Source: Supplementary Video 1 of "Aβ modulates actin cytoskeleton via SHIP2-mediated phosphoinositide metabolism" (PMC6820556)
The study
The authors treat cultured mouse hippocampal neuronal HT22 cells with oligomeric amyloid β (Aβ), a peptide linked to Alzheimer's disease, and use fluorescent biosensors in live cells to study phosphoinositide lipids, the lipid phosphatase SHIP2 and the actin cytoskeleton.

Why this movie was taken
To follow the lipid PI(3,4)P2, a product of SHIP2, in living cells during treatment with 1 µM oligomeric Aβ. Cells express mKate2-TAPP1-PH, a red fluorescent protein fused to a PH domain that binds PI(3,4)P2; it is shown here in greyscale, brighter where there is more sensor. Single panel, inverted fluorescence microscope. The printed clock runs from 00:00:00 to 23:00:00 (read as h:min:s); 139 frames, so about 10 min apart if evenly spaced. Time zero is presumably close to Aβ addition, but this is not stated. No untreated cell is shown for comparison. Scale bar 10 µm.

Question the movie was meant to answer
Does the distribution of the PI(3,4)P2 sensor within the cell change during Aβ treatment, and if so, when, where and how?

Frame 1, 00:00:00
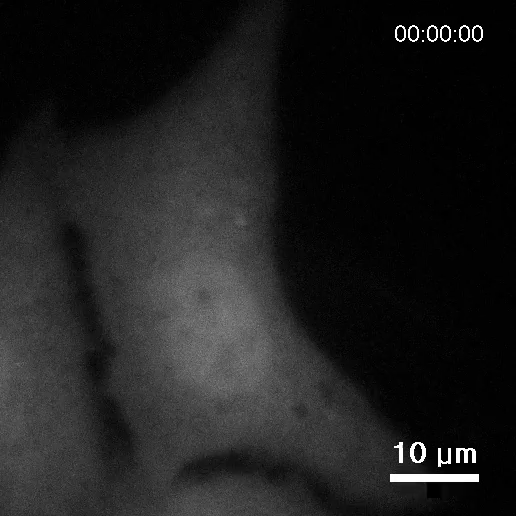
The HT22 cell at the centre, spread between two neighbours and tapering into broad extensions, holds its PI(3,4)P2 sensor mostly in a free, unbound pool. Known biochemistry sets the expectation: PI 3-kinase makes PI(3,4,5)P3 at the plasma membrane, SHIP2 removes its 5-phosphate to give PI(3,4)P2, and 4-phosphatases such as INPP4 remove that in turn. PI(3,4)P2 recruits proteins that shape actin, lamellipodia and endocytosis. The TAPP1 PH domain binds this lipid, so a local rise should pull sensor out of the cytosol onto a membrane, at the cell edge or on endosomes. The experiment asks whether oligomeric Aβ shifts that balance.

At the start, mKate2-TAPP1-PH is spread smoothly through the cytoplasm, with no rim along the free edge and only one or two faint spots near the nucleus, possibly endosomes. The brighter oval is probably the nucleus, which small fusion proteins can enter, and the dark dot within it may be a nucleolus; widefield light from the thickest part of the cell would also brighten this region. No membrane is visibly enriched, but this does not show that PI(3,4)P2 is absent: in other cells a single TAPP1 PH domain fails to detect resting levels of the lipid (PMC6400549), and the cytosolic signal could hide a weak membrane pool. This is the only baseline, since no untreated cell is shown.

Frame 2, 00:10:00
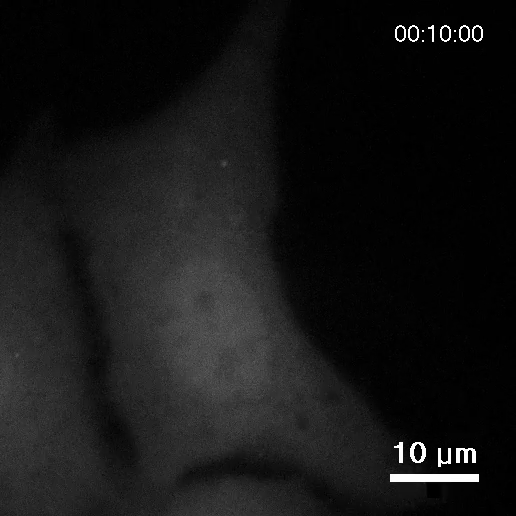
Ten minutes in, the sensor remains mostly unbound, with no sign that PI(3,4)P2 has built up at the plasma membrane: the free edge still lacks a bright rim, and the probable nucleus still stands out smoothly above the cytoplasm. All the cells have dimmed together without any matching gain at a membrane. This argues against sensor moving between compartments and suggests bleaching, or a change in illumination or focus, rather than lipid loss.

A small, sharp spot now lies in the cell's upper extension and another in the left-hand neighbour, while the faint spot near the nucleus is no longer evident. These could be endosomes carrying PI(3,4)P2, since vesicles can travel many micrometres in ten minutes, but they could also be sensor aggregates or vesicles coming into focus. One spot per cell in a single frame is too little to call an Aβ response. The cell keeps its overall shape, with only slight shifts along its edge.

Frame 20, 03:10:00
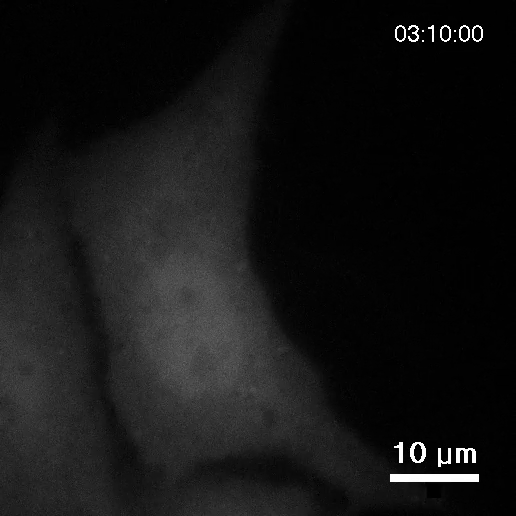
Three hours in, the cell still keeps most of its PI(3,4)P2 sensor unbound, with a smooth cytoplasmic signal and no bright rim along the free edge. Small spots have come and gone in this cell and its left-hand neighbour, and only faint specks remain near the nucleus and free edge. Such turnover fits mobile endosomes moving through focus and shows no sustained PI(3,4)P2 rise on vesicles.

What has changed is the cell's shape. The concave free edge has drawn in by roughly 2-3 µm, mostly after about 01:40, and the probable nucleus has shifted the same way, toward the left-hand neighbour. The cell is probably remodelling its actin and adhesions, with actomyosin pulling the edge in. HT22 cells also move without treatment, so this cannot be assigned to Aβ.

The nuclear signal has not fallen further since 00:10 but is slightly brighter, while the cell's footprint has shrunk by about a tenth and its total fluorescence is unchanged. The early dimming was therefore more likely illumination or focus than steady bleaching, and the slight brightening fits the same sensor held in a smaller area.

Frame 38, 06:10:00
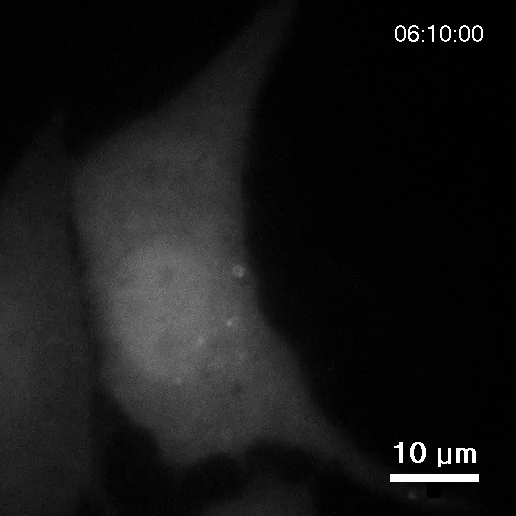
The cell now repeatedly gathers PI(3,4)P2 sensor on small vesicles between the probable nucleus and the free edge, though most sensor stays unbound. Several faint spots line this side by 04:10, and one or more bright ones sit there from 04:40 to 06:00, when about four bright spots mark the strongest recruitment so far. A larger round structure appears close to the edge at 05:30 and is a clear ring by 06:00, about 1.5 µm across; by 06:10 the bright spots have faded and two small ones accompany it. A ring suggests sensor on the limiting membrane of a large vesicle, perhaps a macropinosome or swollen endosome; in other cells TAPP1-based sensors mark PI(3,4)P2 inside macropinocytic cups (PMC4179697). That makes aggregates a poorer explanation for this structure, though they remain possible for the compact spots. The plasma membrane still shows no enriched rim.

The cell is also contracting: its lower extension thins, its lower left margin withdraws and the gap beside its left-hand neighbour widens there. It brightens while that neighbour does not. Its footprint shrinks by about an eighth, but its total fluorescence rises by about a fifth, so thickening alone does not explain the gain and it has probably made more sensor. Without an untreated cell, Aβ cannot be named as the cause.

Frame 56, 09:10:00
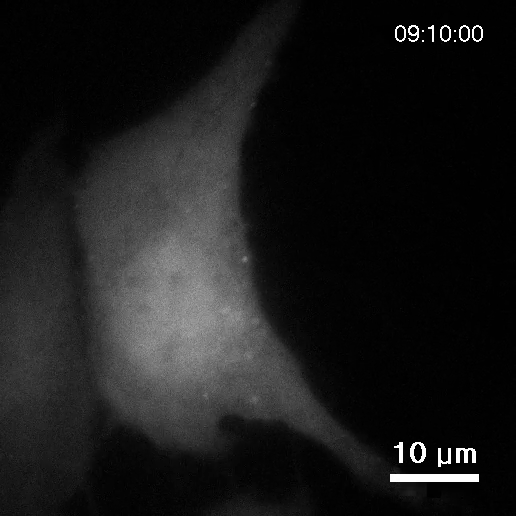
The cell is probably sending PI(3,4)P2 sensor to its endosomes in bouts that build and fade, rather than in a steady rise. The ring is almost gone by 06:20, ten minutes after it was sharp, and few spots remain for the next hour. Compact spots then return beside the probable nucleus, with bright ones from 07:30 to about 09:00, when a group of them reaches toward the free edge. By 09:10 one distinct spot lies at that edge among fainter ones. Vesicles could be gaining and losing the lipid, or moving through focus. The left-hand neighbour also shows a bright pair at 07:40, so this is not unique to one cell. There is still no plasma-membrane rim.

The cell keeps remodelling: the margin between its body and lower extension recedes by about 3 µm and becomes notched, while the lower left margin, withdrawing earlier, now partly spreads back. This is probably local adhesion and actin turnover rather than simple contraction. Its total fluorescence rises by about a quarter although its footprint does not shrink, and the neighbour's brightness ends little changed. That points to more sensor in this cell rather than only a thicker body, and not necessarily to more PI(3,4)P2.

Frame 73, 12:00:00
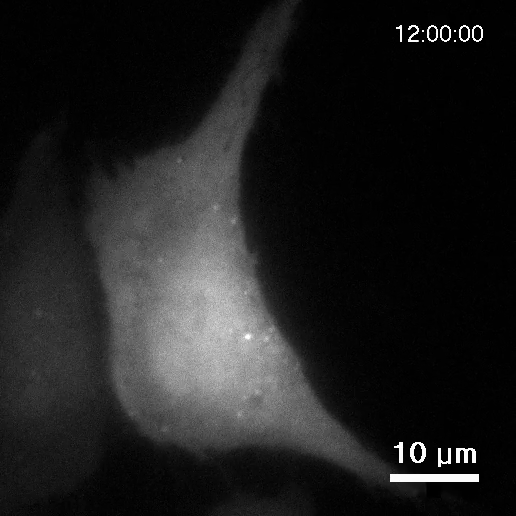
The cell now keeps PI(3,4)P2 sensor on vesicles more persistently. Spots are present throughout, spreading around the probable nucleus by 10:10, and the brightest yet lies at its lower side from 10:30 to 11:40, nearly in one place. By 12:00 a smaller bright spot remains among fainter ones near the free edge. Endosomes making or retaining more PI(3,4)P2, or clustering and fusing, could explain the stronger recurrence; a sensor aggregate could also produce so bright and stationary a spot. The left-hand neighbour shows only occasional spots, one of them bright at 10:00. Most sensor remains unbound, and no plasma-membrane rim appears.

The cell also fills its lower notch by about 10:30, then pulls its upper left margin in by roughly 3 µm, leaving a ragged edge that suggests detaching adhesions. Its body and probable nucleus shift about 3.5 µm away from the left-hand neighbour, reversing the early drift. The cell brightens, but about half of the gain comes in one step at 11:30 that the neighbours share, so it is probably illumination or focus; the rest could be added sensor or thickening.

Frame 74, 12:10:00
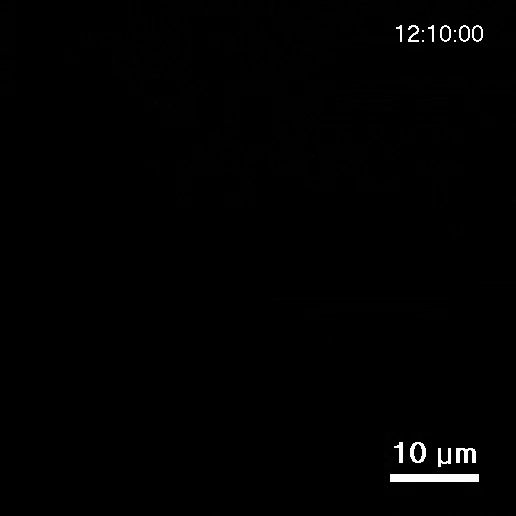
The cells' behaviour cannot be read at this time point: all sensor signal, from the central cell and its left-hand neighbour alike, is gone in one ten-minute step, which almost certainly means a missed exposure or shutter failure rather than biology. A fall in PI(3,4)P2 would only release mKate2-TAPP1-PH from vesicles into the cytosol, where it would still fluoresce. Lysis or detachment could empty a cell, but would hardly remove both cells at once without leaving debris or residual fluorescence, and degradation or bleaching would be unlikely to erase the whole pool so abruptly and evenly.

The bright spot and fainter vesicles near the free edge at 12:00 therefore cannot be said to have persisted, moved or dispersed. If the signal returns at a similar level with the cell's shape intact, that would confirm a lost frame. The blackout also makes an illumination change a somewhat more plausible cause of the dimming at 00:10.

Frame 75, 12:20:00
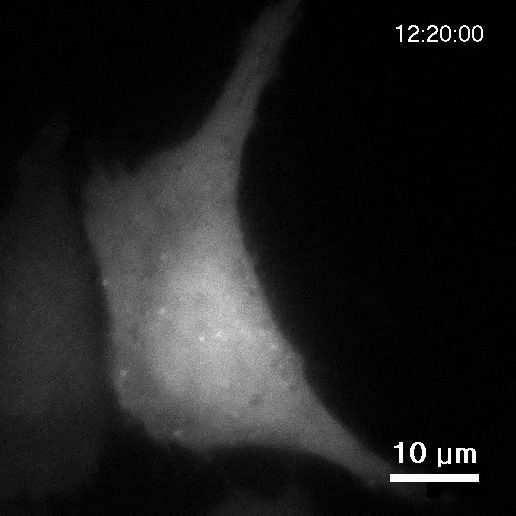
The cell is intact and still has PI(3,4)P2 sensor on scattered vesicles, so the blank at 12:10 was a lost exposure, not a biological event. Both the central cell and its dimmer left-hand neighbour are back, and the central cell keeps its long extensions and ragged upper left margin, which rules out lysis, detachment or loss of sensor.

Two compact spots now overlie the lower part of the probable nucleus, most likely endosomes above or below it in this widefield view. Fainter ones lie beside the nucleus, near the free edge and along the margins facing the left-hand neighbour and at the base of the cell. This fits the recurring recruitment seen since about 10:10, but with a twenty-minute gap no spot can be matched to those at 12:00. Small dark patches near the free edge are probably vacuoles or other organelles that exclude the sensor. Most sensor remains unbound, with no plasma-membrane rim.

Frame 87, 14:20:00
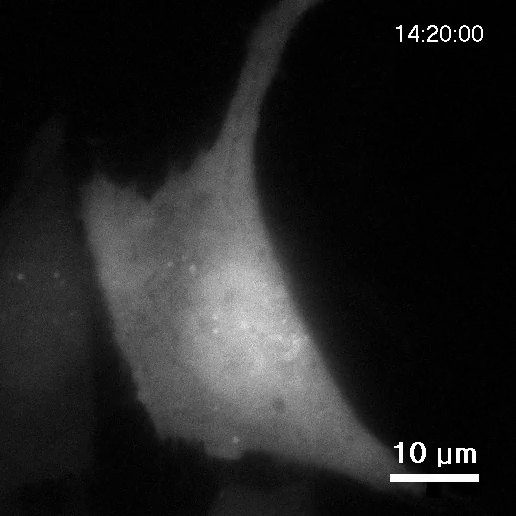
The cell continues to recruit PI(3,4)P2 sensor to vesicles, increasingly on the free-edge side of the probable nucleus. Bright spots lie mainly on the opposite side at 12:40-13:00; two appear near the free edge at 13:20 and become a bright clump by 13:30, partly ring-like at 13:40-13:50. By 14:00 the clump has become several separate spots, with bright ones over the nucleus, and by 14:20 most spots are dimmer and curved, partly ring-like structures occupy its place. Endosomes may have gathered, fused or enlarged and separated again, though a focus change could also reveal their membranes. These outlines again favour vesicles over aggregates there. The left-hand neighbour now shows spots repeatedly, most of them around 14:00.

The cell body and nucleus move about 3-4 µm toward the open side, straightening the concave free edge while the lower left margin withdraws. The upper left margin notches sharply after 14:00, probably as adhesions release under tension. The edge advances without a sensor-rich rim, so this movement has no detectable plasma-membrane PI(3,4)P2 enrichment.

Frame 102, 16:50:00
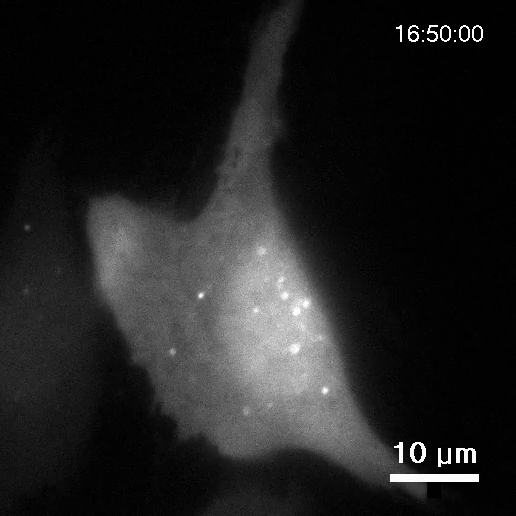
The cell now holds PI(3,4)P2 sensor on vesicles at its strongest and most sustained level so far, concentrated on the free-edge side of the probable nucleus. The curved structures there give way to compact spots by 15:20, which brighten and cluster to a peak around 16:20. By 16:50 the spots are generally smaller and more scattered. Endosomes may be gaining PI(3,4)P2 while clustering, fusing and separating, though aggregates remain possible for the compact spots. A spot on the opposite side of the nucleus is present in every frame from 14:50 onward, perhaps one long-lived vesicle. Spot signal rises several-fold while the cell's total fluorescence hardly changes, so added sensor does not explain this rise. The left-hand neighbour shows a few weak spots, including a short row at 16:00-16:10.

The cell also withdraws by about 4 µm or more between its upper left lobe and upper extension, mostly after 15:10, while its lower left margin retracts raggedly. The lobe itself rounds up and brightens from about 16:20, probably as it thickens. Its nucleus and free edge shift toward the open side, probably as rear adhesions release, still without a plasma-membrane rim.

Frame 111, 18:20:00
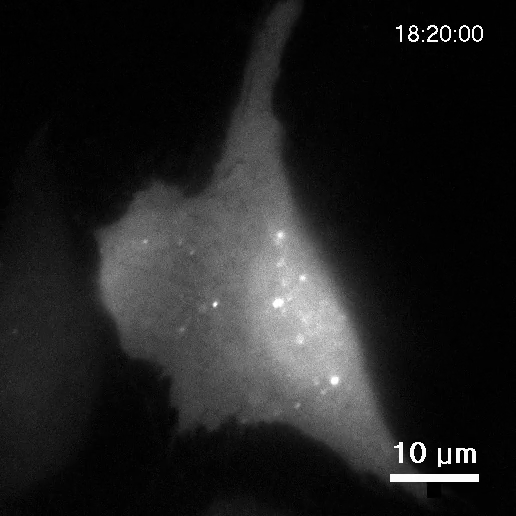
The cell now spreads PI(3,4)P2 sensor over more vesicles, then ends with fewer, some of them bright. Compact spots multiply by 17:20, stay numerous until 18:00 in a loose band on the free-edge side of the probable nucleus, and thin out by 18:20. Endosomes may be clustering or fusing while others lose PI(3,4)P2 or leave focus. The spot opposite the free edge is seen throughout, strengthening the case for one long-lived vesicle, though a stable aggregate would also persist. The left-hand neighbour shows only a few weak spots.

The upper left lobe flattens and dims as the margin between it and the upper extension spreads back by almost 3 µm with a ragged edge, probably through renewed actin protrusion. Meanwhile the lower margin withdraws about 4 µm, notching after 18:00 and leaving tooth-like remnants, probably at lingering adhesions. The nucleus and free edge keep shifting toward the open side. Neither advancing margin gains a sensor-rich rim.

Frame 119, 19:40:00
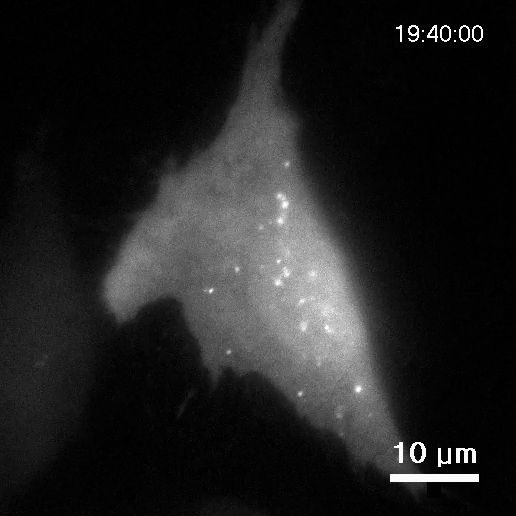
The cell reaches its strongest recruitment of PI(3,4)P2 sensor to vesicles so far, so the thinning at 18:20 was temporary. Spots multiply abruptly at 18:40 on both sides of the probable nucleus and stay bright and numerous afterwards. A bright spot on the free-edge side of the body becomes a cluster by 18:50, while others line up into a column extending toward the upper extension. By 19:30 the cluster has dimmed into smaller spots and bright ones gather at the column's far end. Endosomes may be clustering, separating and travelling along microtubules, although lipid turnover or focus could contribute. Two spots, one near the lower free edge and the other opposite, seem to persist, either as long-lived vesicles or stable aggregates. The left-hand neighbour shows only faint specks.

The cell also retracts its lower left side, carving a deep notch that leaves a narrow lobe. By 19:40 its lower margin has withdrawn about 6 µm, leaving a thin strand behind, which supports release under tension at lingering adhesions. Meanwhile the margin near the upper extension fills in by about 3 µm, again without a sensor-rich rim.

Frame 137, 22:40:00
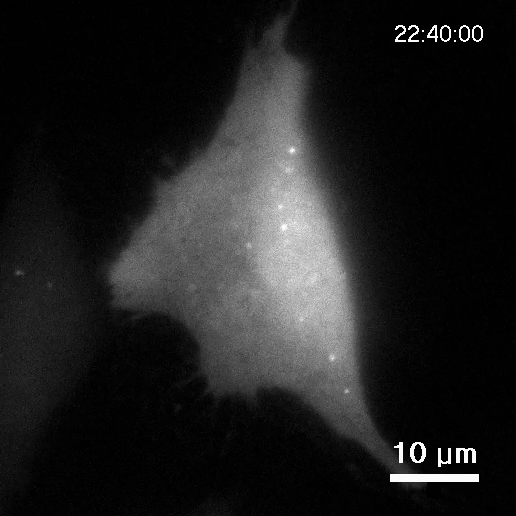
The cell keeps PI(3,4)P2 sensor on many vesicles until about 21:30, then gradually loses most of them, ending with a few compact spots on the free-edge side. The column near the upper extension shortens by 20:20 to a bright spot with fainter ones below it, and that spot stays near the base of the extension to the end, perhaps one long-lived vesicle. From about 20:00 to 21:30 other spots line up between the lower left notch and the nucleus, consistent with endosomes on microtubules. The spots opposite the free edge fade after about 21:50, making a stable aggregate less likely there. Endosomes may be losing PI(3,4)P2 or moving out of focus, though the remaining spots are still sharp; earlier lulls reversed, so this need not be a lasting decline. The left-hand neighbour shows two weak spots at the end.

The cell also shifts its nucleus roughly 5 µm toward the broadening upper extension while its lower extension narrows. Its lower margin first withdraws further, until about 20:20, then spreads back by up to almost 5 µm from 20:40, leaving the notch shallower and rounder. Actin protrusion and retraction are probably redistributing the cell body, still without a sensor-rich plasma-membrane rim.

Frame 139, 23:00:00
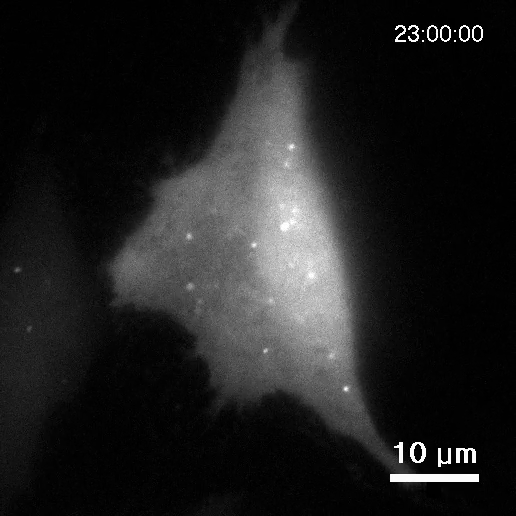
The cell brings PI(3,4)P2 sensor back onto many vesicles within ten minutes, so the decline at 22:40 was another lull. By 22:50 spots reappear on both sides of the probable nucleus and a bright cluster forms over its upper part. By 23:00 the cluster is dominated by one larger spot with fainter ones beside it, perhaps endosomes docking or fusing, and another spot has appeared toward the left lobe. Renewed lipid production could explain the return, but a focus shift could also bring vesicles into view. Two spots near the lower free edge hold their places throughout, as long-lived vesicles or aggregates would. The left-hand neighbour shows two weak spots.

The cell's upper left margin draws in by only 1-2 µm, and no plasma-membrane rim appears. Over 23 hours, this cell thus moves from almost no spots to fluctuating vesicular recruitment, recurrent from about 04:00 and stronger after 10:00, with most sensor still unbound. Without an untreated cell, Aβ cannot be named as the cause, nor SHIP2 as the lipid's source.

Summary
PI 3-kinase and SHIP2 can supply PI(3,4)P2, while 4-phosphatases remove it. mKate2-TAPP1-PH leaves the cytosol for a membrane where this lipid is sufficiently abundant. At 00:00 the central HT22 cell holds nearly all its sensor unbound, with one or two faint spots. Small spots come and go until about 04:00, then recur beside the probable nucleus, including a ring about 1.5 µm across near the free edge at 05:30-06:10. Spots are more persistent after about 10:00 and rise sharply from about 15:20, being strongest at 18:40-20:00; they decline after about 21:30 to a lull at 22:40 that partly reverses by 23:00. The spots are probably endosomes fluctuating in lipid, position or focus. The blank at 12:10 was a lost exposure.

Meanwhile the cell contracts from its broad spread shape, mostly before 07:00, and retracts its lower left side in ragged steps. After an early drift toward the left-hand neighbour, its nucleus turns back at about 08:30 and moves toward the open side until about 20:00, probably by actin remodelling and adhesion release. Its total fluorescence roughly doubles between 00:30 and 14:00, partly in two steps shared with its neighbours that are probably illumination or focus, while the left-hand neighbour ends dimmer. Thickening alone would not raise the total, so the central cell probably gained sensor.

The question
The movie answers this partly. The sensor's distribution does change: from nearly smooth at 00:00, to a few vesicle-like structures by 06:10, scattered spots at 12:20, and many bright spots at 16:20-20:00. They concentrate around the probable nucleus and toward the free edge. The rise fluctuates and most sensor stays unbound. No plasma-membrane rim appears, although a weak membrane pool could be hidden in widefield, and a single TAPP1 PH domain misses low lipid levels in other cells (PMC6400549). In SH-SY5Y cells, Aβ instead concentrated a TAPP1-PH sensor at the plasma membrane, depending on the receptor FcγRIIb (PMC5106215).

This suggests more PI(3,4)P2 on vesicles. Rising sensor level may contribute to the increase before about 14:00, but between then and 20:00 spot signal rises about fivefold while total fluorescence changes by only a few percent. Aggregates remain possible. Without an untreated cell or SHIP2 inhibition, neither Aβ nor SHIP2 can be named as the cause.

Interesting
1. The cell forms ring-like structures at 05:30-06:10 and between 13:40 and 14:20; the later ones give way to compact spots. They may be macropinosomes or swollen endosomes that mature or shrink; moderate confidence that they are vesicles, low on identity. Test with fluid-phase dextran, Rab5 and Rab7 markers, and faster confocal imaging.

2. The dimmer left-hand neighbour shows fewer, weaker spots than the brightening central cell, yet its spots also become somewhat more frequent late on while its own signal falls. Spot visibility may depend partly on sensor level or cell thickness, but a slow change in lipid or trafficking in both cells would also fit; low confidence from two cells. Test by relating spot number to expression across many treated and untreated cells, with a volume marker and a PH mutant that cannot bind the lipid.

3. Margins advance without a sensor-rich rim, while retreating ones leave tooth-like remnants at 18:20. Protrusion may need little PI(3,4)P2, or the sensor may be too weak to show it; remnants may mark lingering adhesions. Fairly confident of the shapes, unsure of the mechanism. Test with TIRF imaging of a higher-avidity sensor, paxillin and actin, and myosin inhibition.

